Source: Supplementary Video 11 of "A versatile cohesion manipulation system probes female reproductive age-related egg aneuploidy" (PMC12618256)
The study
The authors made knock-in mice in which REC8, a meiosis-specific subunit of the cohesin complex that holds sister chromatids together, carries an FKBP12-F36V-mClover3 tag. The small molecule dTAG-13 targets the tagged protein for breakdown by the proteasome. They use oocytes and eggs from these mice to study chromosome behaviour in meiosis.

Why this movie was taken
It belongs to a set of four conditions (DMSO control, dTAG-13 alone, the actin-disrupting drug Cytochalasin D alone, and both drugs). This is the dTAG-13 alone condition: a live egg from a young REC8-FKBP12-F36V-mClover3 female, matured in vitro and arrested in metaphase II. Grey is H2B-mScarlet, which marks chromatin; REC8, spindle and actin are not shown. Single panel, confocal time-lapse, one frame every 6 min; the printed clock runs from 0 to 300 min, with 0 the start of imaging. Stacks were about 40 µm deep with 1.5 µm steps; how they were projected for the movie is not stated. Scale bar 10 µm.

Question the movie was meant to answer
Does the arrangement of the chromatids change over time in an egg treated with dTAG-13, and if so, when and how?

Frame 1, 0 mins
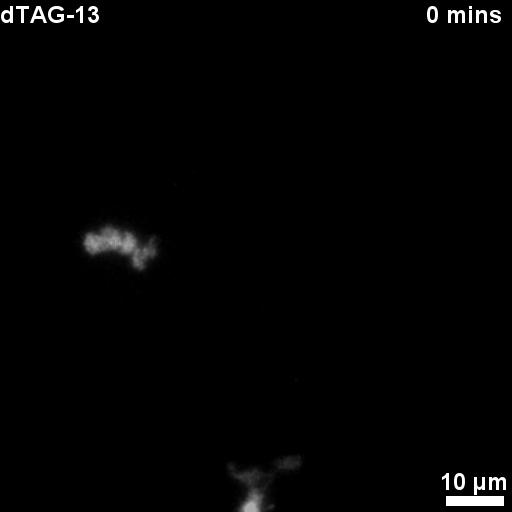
The egg is holding at metaphase II, when each chromosome should be a pair of sister chromatids balanced at the spindle equator. Normally, microtubules pull sister kinetochores toward opposite poles, while REC8 cohesin, which by this stage survives mainly around the centromeres, resists that pull. The balance lasts until fertilisation, when separase cleaves REC8 and anaphase II begins. Here dTAG-13 bypasses that trigger by sending tagged REC8 to the proteasome, so the experiment asks what the chromatids do when their linkage is removed in an egg that has not been activated. Actin is left undisturbed, for comparison with the Cytochalasin D conditions.

At time zero the chromatin, reported by H2B-mScarlet, still forms a single plate-like band about 12 µm long, so the chromatids have not separated into two masses. The plate is not perfectly ordered: most of it is a dense, slightly curved bar, but a dimmer cluster at one end is bent out of line. That could be early loss of cohesion, imperfect alignment or a tilted plate; H2B alone cannot distinguish sister pairs from single chromatids. How long dTAG-13 has been present is not stated. The irregular chromatin nearly 50 µm away is probably in the first polar body, though no membrane is visible to confirm this.

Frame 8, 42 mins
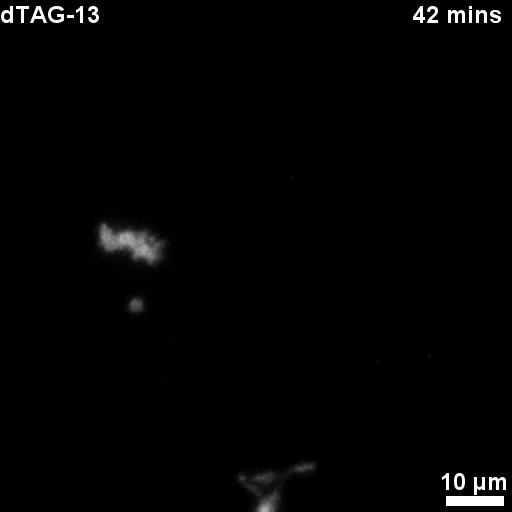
One small piece of chromatin escapes from the plate and moves toward what is probably a spindle pole, while the rest stays at the equator. H2B-mScarlet shows a bulge beside the bent end at 12 minutes, a detached round body by 24 minutes, and the same body about 10 µm from the plate by 42. It widens the gap by roughly 6 µm in 18 minutes, roughly at right angles to the plate, which favours a pull along kinetochore microtubules over random drift. Its size, about 2.5 µm, would suit a single chromatid freed by REC8 loss, but a misattached whole chromosome could look the same.

Another knob juts from the opposite face at 12 minutes but never visibly separates. Most of the bent cluster falls back into line, so bending alone did not mark lost cohesion. This is not a synchronous anaphase: either cohesion persists on most chromosomes, or freed chromatids are being held near the equator by opposing microtubule attachments.

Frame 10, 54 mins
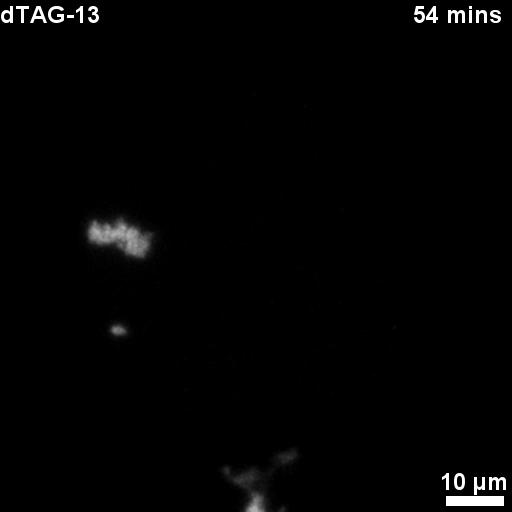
The escaped chromatin keeps travelling poleward while the egg holds the rest of its chromosomes at the equator, so loss of balance is still confined to one piece. Its gap from the plate centre grows from about 10.5 µm to 14 µm by 48 minutes and 16 µm by 54, and the last step is slightly slower. Mouse egg spindles measured at prometaphase II are about 33 µm long, and chromosomes straying 15 µm from the centre lie roughly at a pole (PMC6680117), so the piece is probably close to the pole. Slowing there would fit a kinetochore reaching the end of its microtubules, but without a spindle marker, other transport through the cytoplasm remains possible. The piece also becomes flatter, perhaps by turning.

No partner appears on the opposite side. If this is a single chromatid, its sister probably remains in the plate, which stays about 11 µm long. The jutting end settles back toward the main bar while small knobs shift elsewhere, suggesting continued microtubule tugging without further separation.

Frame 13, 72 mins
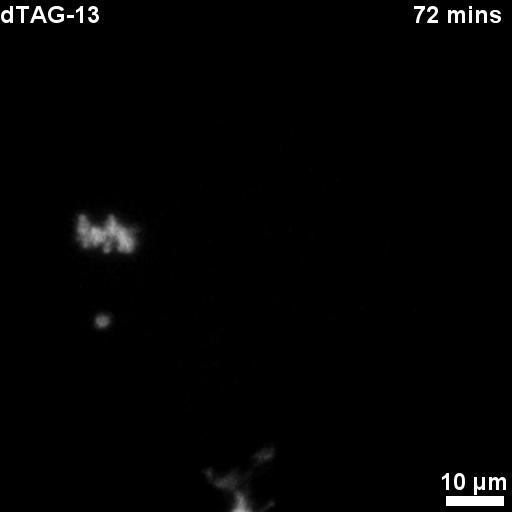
The escaped chromatin stops its poleward run, while the chromosomes left at the equator lose their tight alignment without breaking away. The piece sits about 16–16.5 µm from the plate centre at 54–60 minutes, then moves back toward the plate by about 1.5 µm, to 15 µm at 72. The stall supports arrival at or near a pole, and the return shows that it is not rigidly fixed there. Its flattened profile becomes round, probably as it turns.

H2B-mScarlet now shows a jagged plate. Two knobs stand out from the face away from the escaped piece at 60 minutes, partly draw back by 66 and are prominent again at 72, while smaller knobs appear on the opposite face. The end with one of these knobs thickens from roughly 4 to 6 µm, but the plate stays about 11 µm long. Weakened cohesion could let chromatids shift back and forth as microtubule attachments change, though intact pairs can also wobble, and plate rotation could alter the outline. Chromatin still bridges the equator, so anaphase-like splitting has not occurred.

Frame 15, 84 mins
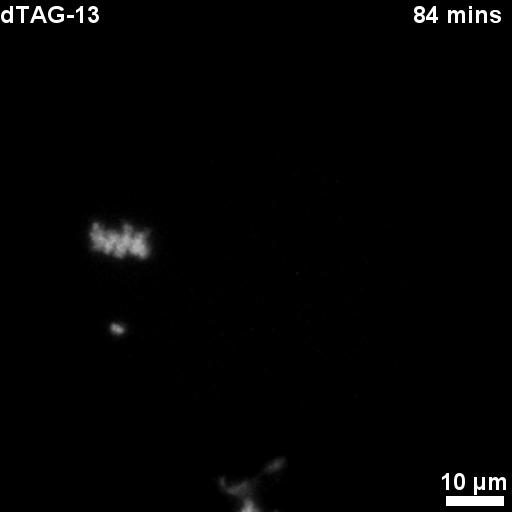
The egg reaches a standoff: the escaped chromatin stays parked about 15 µm from the plate centre, probably near a spindle pole, while the remaining chromosomes shift around the equator without another release. Plate and escapee move together by roughly 2.5 µm, and the likely polar body moves in much the same direction. That is mainly whole-egg or stage drift, not renewed poleward transport.

Within the plate, the two prominent knobs shorten by 78 minutes and a faint projection appears at the opposite end. By 84 some deep notches have filled, giving a broader, more continuous band about 11 µm long. Weakened cohesion with changing kinetochore attachments could produce this back-and-forth, but so could wobbling intact pairs or plate rotation.

The escapee turns from round to compact, elongated and faintly two-lobed. Turning could reveal a folded single chromatid, but the lobes could also be joined sisters, so its identity remains open.

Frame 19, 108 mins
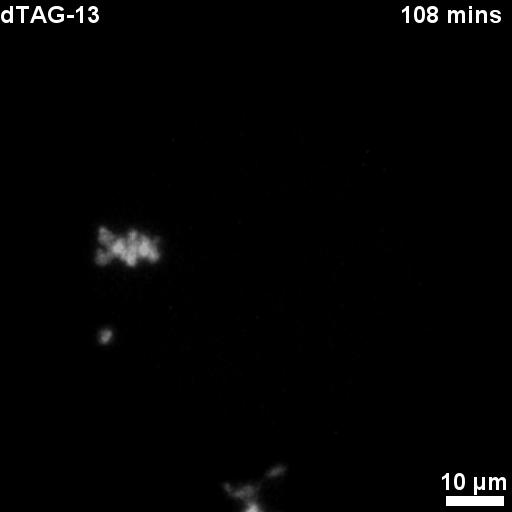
The equatorial balance starts to fail at one end of the plate, where chromatin splits toward both faces. At 96 minutes that end is still continuous. By 102, a dim, round body about 2.5 µm across stands apart on the face toward the escapee, while a similar knob juts from the opposite face, roughly 4 µm away. By 108 they still form an open fork, but the gap has narrowed slightly and the first body again touches the plate.

Two small masses displaced in opposite directions are what sister chromatids might do after losing REC8, but they could be unrelated chromosomes. The partial return suggests microtubules are still holding or recapturing the chromatin. At the other end, a projection grows at 96–102 and retracts, so most of the plate holds together.

The escapee drifts out from about 15 to 16.5 µm from the plate centre by 102 minutes and is back under 16 by 108, while it glides about 3.5 µm sideways relative to the plate, toward the forked end. It may be moving around the pole, or the spindle may be turning; a renewed poleward run is unlikely.

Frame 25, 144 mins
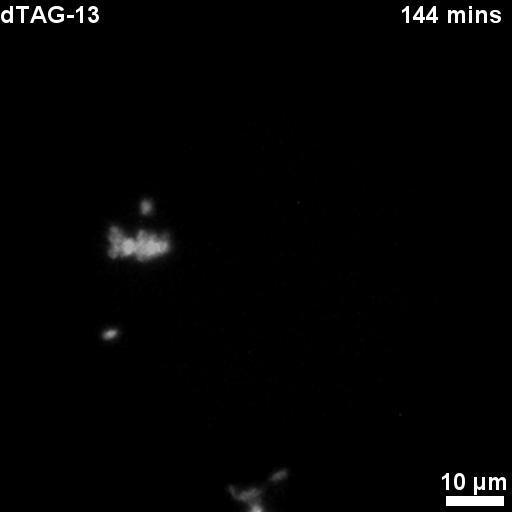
A second piece of chromatin escapes, this time toward the opposite side of the spindle, so loss of balance is no longer limited to one direction. It starts as a knob midway along the plate, on the face away from the first escapee. It hangs about 4 µm from the plate axis at 120–132 minutes, still in contact, then is clear by 138 and nearly 7 µm away by 144. A stall followed by directed movement suggests a tether or opposing pull giving way to poleward force. Its similar size fits a single chromatid freed by REC8 loss, possibly the first piece's sister, though H2B-mScarlet cannot show kinship or rule out a whole chromosome.

The forked end does not release: it fills in, reopens at 138 and partly closes again, as expected if its chromatin remains under opposing pulls. The first escapee reaches about 17 µm and returns to 16, consistent with lingering near a pole. Most chromatin stays in the 10.5 µm plate, so release remains piecemeal rather than a synchronous anaphase.

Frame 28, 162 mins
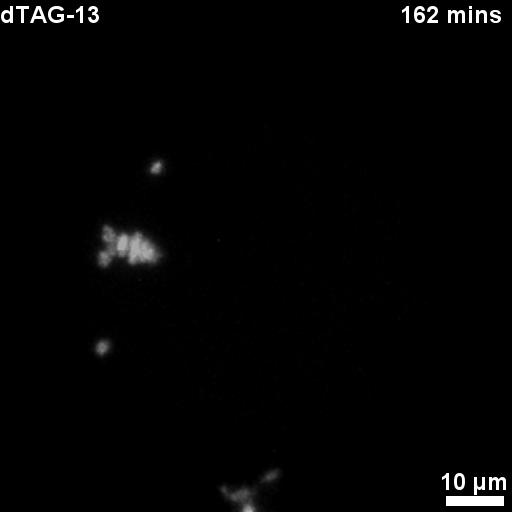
The second escaped piece makes a fast poleward run and now mirrors the first, so the egg holds one separated piece on each side of the equator. Its distance from the plate centre grows from nearly 7 µm to about 8 by 150 minutes, 11 by 156 and 14.5 by 162. This speeding up, from about 0.2 to 0.6 µm/min, suggests that whatever restrained it has gone and microtubule pulling is unopposed. The two pieces are similar in size and lie in line with the plate's middle, as expected for opposite poles. They could be sisters, but H2B-mScarlet cannot show it.

The first piece shifts outward to nearly 18 µm, perhaps with spindle lengthening or by moving past the pole.

The forked end narrows at 156, then reopens to about 4.5 µm, still joined to the plate. The remaining chromatin resolves into blocks stretched along the spindle axis, probably by opposing kinetochore pulls, though plate rotation could contribute. The plate still has not split.

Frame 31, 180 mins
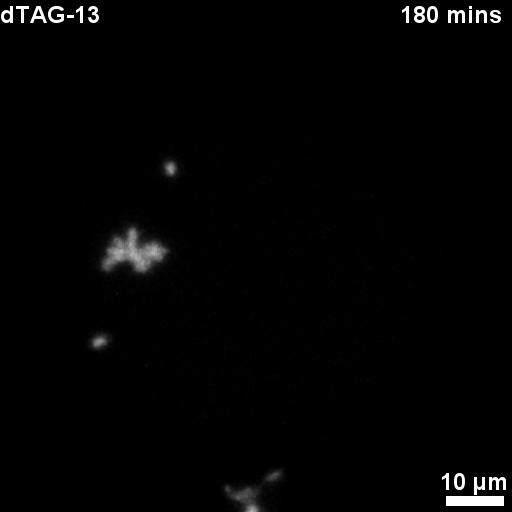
The second escaped piece slows at the end of its poleward run, leaving the two pieces almost equally far from the equator and probably one near each spindle pole. It moves from 14.5 µm to about 15.5 µm from the plate centre in 18 minutes, whereas it had covered about 3.5 µm in the 6 minutes before that. The first piece falls back from nearly 18 to about 16.5 µm. The pieces stay roughly 32 µm apart, so its earlier excursion was probably not sustained spindle lengthening. The line joining them tilts by about 5°, perhaps because the spindle is turning.

The remaining chromosomes become more scattered but release nothing. The fork largely fills in by 168 minutes, again without escape, and by 180 that end points only toward the first piece. A narrow mid-plate projection toward the second piece shortens at 174 and extends again by 180. The resulting zigzag, with displacements staggered between the faces, would suit weakly linked or separated chromatids pulled independently, though plate rotation could contribute.

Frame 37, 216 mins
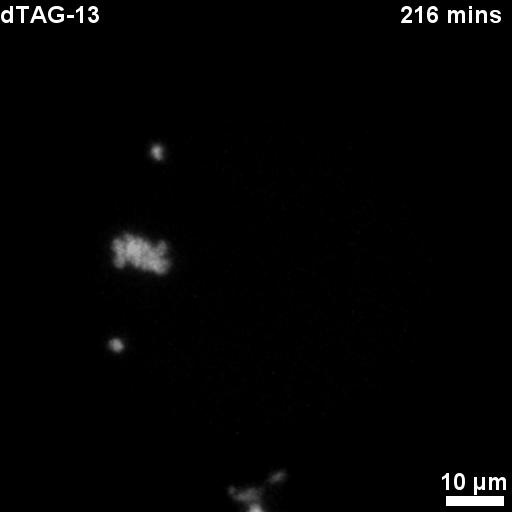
The egg again pulls straying chromatin back to the equator, so most of its chromosomes remain in a contested plate and nothing new escapes. The mid-plate projection shortens at 186 minutes, extends again at 192 as clefts cut the plate into blocks, then withdraws by 198. At the end opposite the earlier fork, a dim round knob rises toward the second piece, hangs by a thin neck at 204 and is drawn back by 210. Such reversals suggest shifting kinetochore attachments or residual linkage. By 216 the band is compact, about 10.5–11 µm long, with notches at both ends. It has regained order without necessarily regaining cohesion: separated chromatids held by microtubules from both poles could also gather here.

The first piece wanders between about 16 and 17 µm, while the second moves outward from about 15.5 to nearly 18 µm, mostly after 204. The line joining them swings about 10° and now lies nearly square to the plate. The plate's own long axis, if anything, tilts the opposite way, so the pieces probably shift around the poles rather than the whole spindle simply rotating.

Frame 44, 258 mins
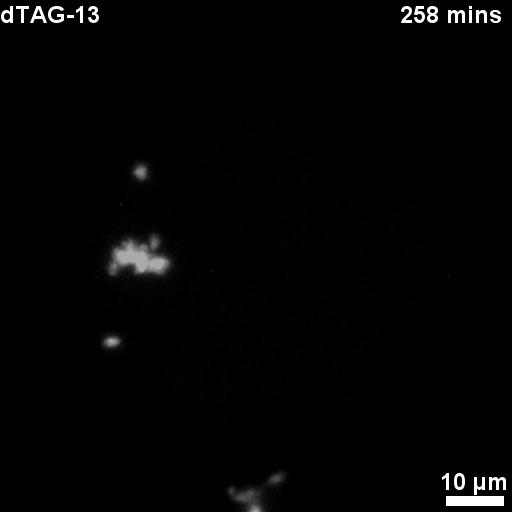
The plate loses the compact order it had regained, as chromatin at both ends is pulled off the equator in opposite directions. At the end nearer the first piece, a dim body about 2 µm across detaches toward that piece by 228 minutes and is back in the plate by 234; a knob juts there again at 240 but stays attached. It was probably recaptured rather than released. In eggs partly stripped of REC8 but with intact actin, about 62% of stray chromatids likewise rejoin the equator (PMC9858517). The plate meanwhile arches, with its middle displaced toward the second piece and one end block almost cut off at 246, then partly refills. By 258, a similar body stands nearly clear near the opposite end, about 3.5 µm from the plate axis and toward the second piece. These detachments suit single chromatids under unequal pulls, though H2B-mScarlet still cannot identify them.

The two far pieces come closer, from about 34 to 29.5 µm apart. The second moves inward between 228 and 240, the first mainly after 246. Spindle shortening or tilting could contribute, but the staggered timing favours separate movements near the poles. Most chromatin stays in a plate about 10.5 µm long.

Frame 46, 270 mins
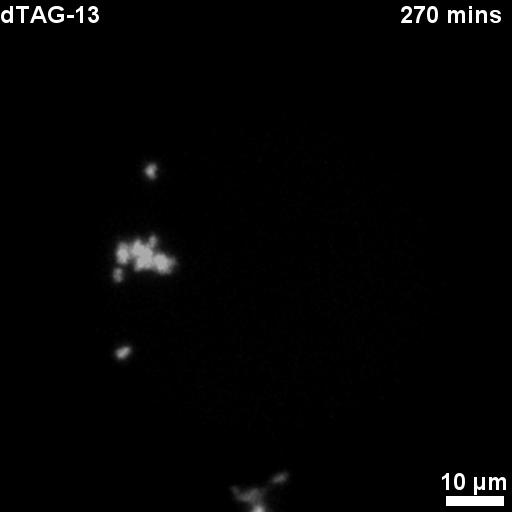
The egg trades one displaced piece for another, as chromatin at the two ends of the plate is drawn toward opposite poles but not carried away. The body on the second piece's side is clear of the plate by 264 minutes, about 4 µm from its axis, then is back in contact by 270. Meanwhile the knob at the opposite end extends toward the first piece and is separated by a narrow gap at 270. Both bodies look faintly two-lobed, so H2B-mScarlet leaves open whether each is a folded single chromatid or a loosely joined pair.

Clefts now divide the plate, with one end block nearly cut off from the central mass, yet its length stays about 10.5 µm. Weakened cohesion probably lets units shift separately while opposing microtubules retain most of them near the equator.

The first far piece returns outward from about 15 to 17 µm, mainly by 264, while the second stays near 14.5–15 µm. Their recent approach was therefore not sustained spindle shortening.

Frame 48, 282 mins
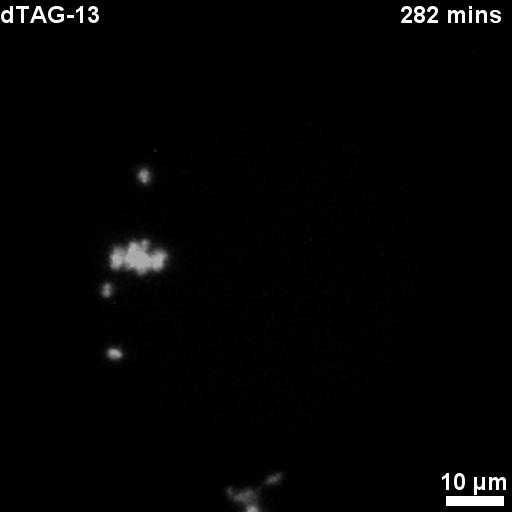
A third piece of chromatin leaves the plate, drawn toward the pole where the first piece lingers, so the egg is losing its equatorial balance again. The two-lobed body at the plate's end moves from about 4 to 5.5 µm off its axis, opening a clear gap and coming within roughly 11 µm of the first piece. Its pace, under 0.2 µm/min, is far below the second piece's final run. Opposing microtubules or a remaining link may still restrain it, so recapture remains possible, as happened to a body at this end earlier. Both lobes travel together, which leaves single chromatid versus joined sisters open.

The rest of the plate regains order: the projection toward the second piece shrinks by 276 minutes and only partly returns, and the end blocks level out. The plate's tilt changes by about 10° while the line between the far pieces barely turns, so the blocks probably shifted along the spindle rather than the spindle rotating. The far pieces stay about 17 and 14 µm from the plate centre.

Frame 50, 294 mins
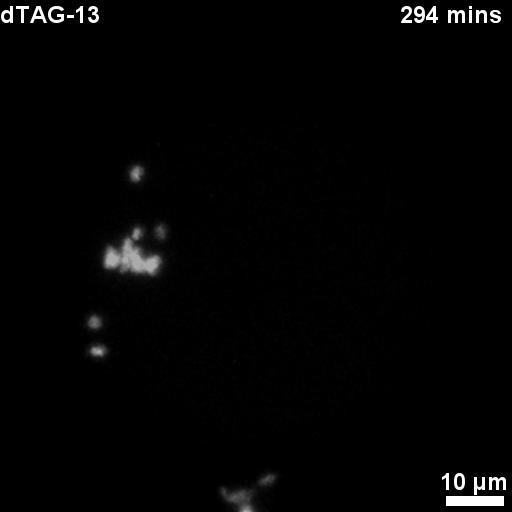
The egg's equatorial balance now fails in several places at once: the third piece makes its poleward run while two more bodies are drawn toward the opposite pole. The third piece moves from about 5.5 µm off the plate to nearly 8 by 288 minutes and 12 by 294. This acceleration to about 0.7 µm/min, like the second piece's earlier run, suggests that its restraint gave way rather than recapturing it. It now lies about 5 µm from the first piece, favouring a shared pole, and its two lobes look merged into a rounder body, perhaps through turning.

A dim body appears off the far end of the plate at 288 minutes and stands about 5 µm away by 294; a mid-plate knob is nearly pinched off at the tip of a spike but is not yet clear of it. Separation toward both poles would suit chromatids pulled apart after REC8 loss, but H2B-mScarlet cannot pair them as sisters, and either new body could still be recaptured. Most chromatin remains in the notched plate, so this is still not a synchronous anaphase.

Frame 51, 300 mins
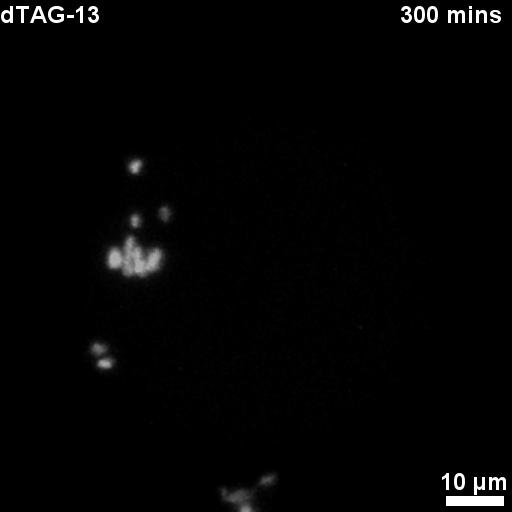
The egg ends the recording with its equatorial arrangement breaking down faster, as three freed pieces move poleward at once. The third piece gains about another 4 µm on the plate in 6 minutes, keeping up the fast pace of its previous step, and comes within 3 µm of the first piece, strengthening the case for a shared pole. Toward the opposite pole, the dim body moves from about 5 to 8.5 µm off the plate, and the mid-plate body comes free of its spike and reaches 6.5, so neither has been recaptured.

The two long-separated pieces also move outward, from about 31 to 34 µm apart. The spindle may be lengthening, but similar spreading reversed earlier. The plate, still nearly 10 µm long, resolves into blocks stretched along the spindle axis, probably under opposing kinetochore pulls.

Five pieces are now clear, two on one side and three on the other. The dim body carries only about half the H2B-mScarlet signal of the first piece, so the five need not be equivalent, though chromosomes differ in size and depth may dim it. The pattern suits progressive loss of REC8 cohesion, released piecemeal and later accelerating, rather than one synchronous anaphase. The matched DMSO egg kept one plate for the same 300 minutes, which supports a role for dTAG-13, but that is one egg per condition.

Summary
In a metaphase II egg, kinetochore microtubules pull sister chromatids toward opposite poles while centromeric REC8 cohesin resists, holding chromosomes at the equator. dTAG-13 should remove that resistance without fertilisation. H2B-mScarlet shows one irregular plate at 0 minutes, then piecemeal loss. One piece detaches by 24 minutes and reaches about 16 µm from the plate centre by 54, probably near a pole. A second hangs beside the opposite face at 120–132, then runs to 14.5 µm by 162. Meanwhile the plate becomes jagged and forks at one end, but partly regains order, as at 216, probably because microtubules from both poles still hold most chromatin. Disorder then returns: small bodies detach and rejoin at 228–234 and 264–270. From 282 a third piece runs toward the first, and two more leave the opposite face by 300. At 300, five pieces are clear, but a blocky plate about 10 µm long remains.

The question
Yes, the arrangement changes. Chromatin scatters from the plate progressively and unequally: one piece by 24 minutes, a second on the opposite side by 138–162, then three more, with loss fastest at 282–300. Comparing 0, 84, 162, 270 and 300 minutes shows this; 216 shows that order can return temporarily. The plate never splits into two masses, so this is not synchronous anaphase. The movie shows clearly when and how chromatin moves, but answers the chromatid question only partly: H2B cannot distinguish single chromatids from sister pairs. The matched DMSO egg (Video 9) keeps one plate for 300 minutes, and the egg given both drugs (Video 12) has pieces off both faces early on, which fits a role for REC8 loss, with actin limiting the scatter. Yet another DMSO egg (Video 5) loses a piece to about 10 µm at 65–105 minutes and regains it, so a brief escape alone is not proof; lasting, two-sided loss is the stronger sign. One egg per condition, without visible REC8 or spindle, cannot establish cause.

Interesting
1. Freed pieces may wait, then run. The second hung near 4 µm before reaching about 0.6 µm/min; the third crept, then moved at about 0.7 µm/min. A last cohesin link or opposing attachment may have given way. The motion is clear, the cause uncertain. Imaging REC8-mClover3, kinetochores and microtubules together could separate these.

2. Detached bodies can rejoin the plate (102–108, 228–234, 264–270). Single chromatids may be held by microtubules from both poles: in mouse eggs over 20% of metaphase II chromosomes already have merotelic or lateral attachments (PMC6680117). Intact actin may help: after partial REC8 loss about 62% of stray chromatids realigned, but only about 31% with Cytochalasin D (PMC9858517). I am fairly confident of the returns, though overlap in projection could mimic contact. Tracking in 3D with kinetochore labels, in the same egg type with and without Cytochalasin D, would test this.

3. The two earliest escapees never return, yet shift independently between about 14 and 18 µm from the plate centre. They may be attached to one pole, or have moved beyond it. Their persistence is clear, their attachment a guess. Spindle-pole and kinetochore markers, plus brief microtubule depolymerisation, would test it.

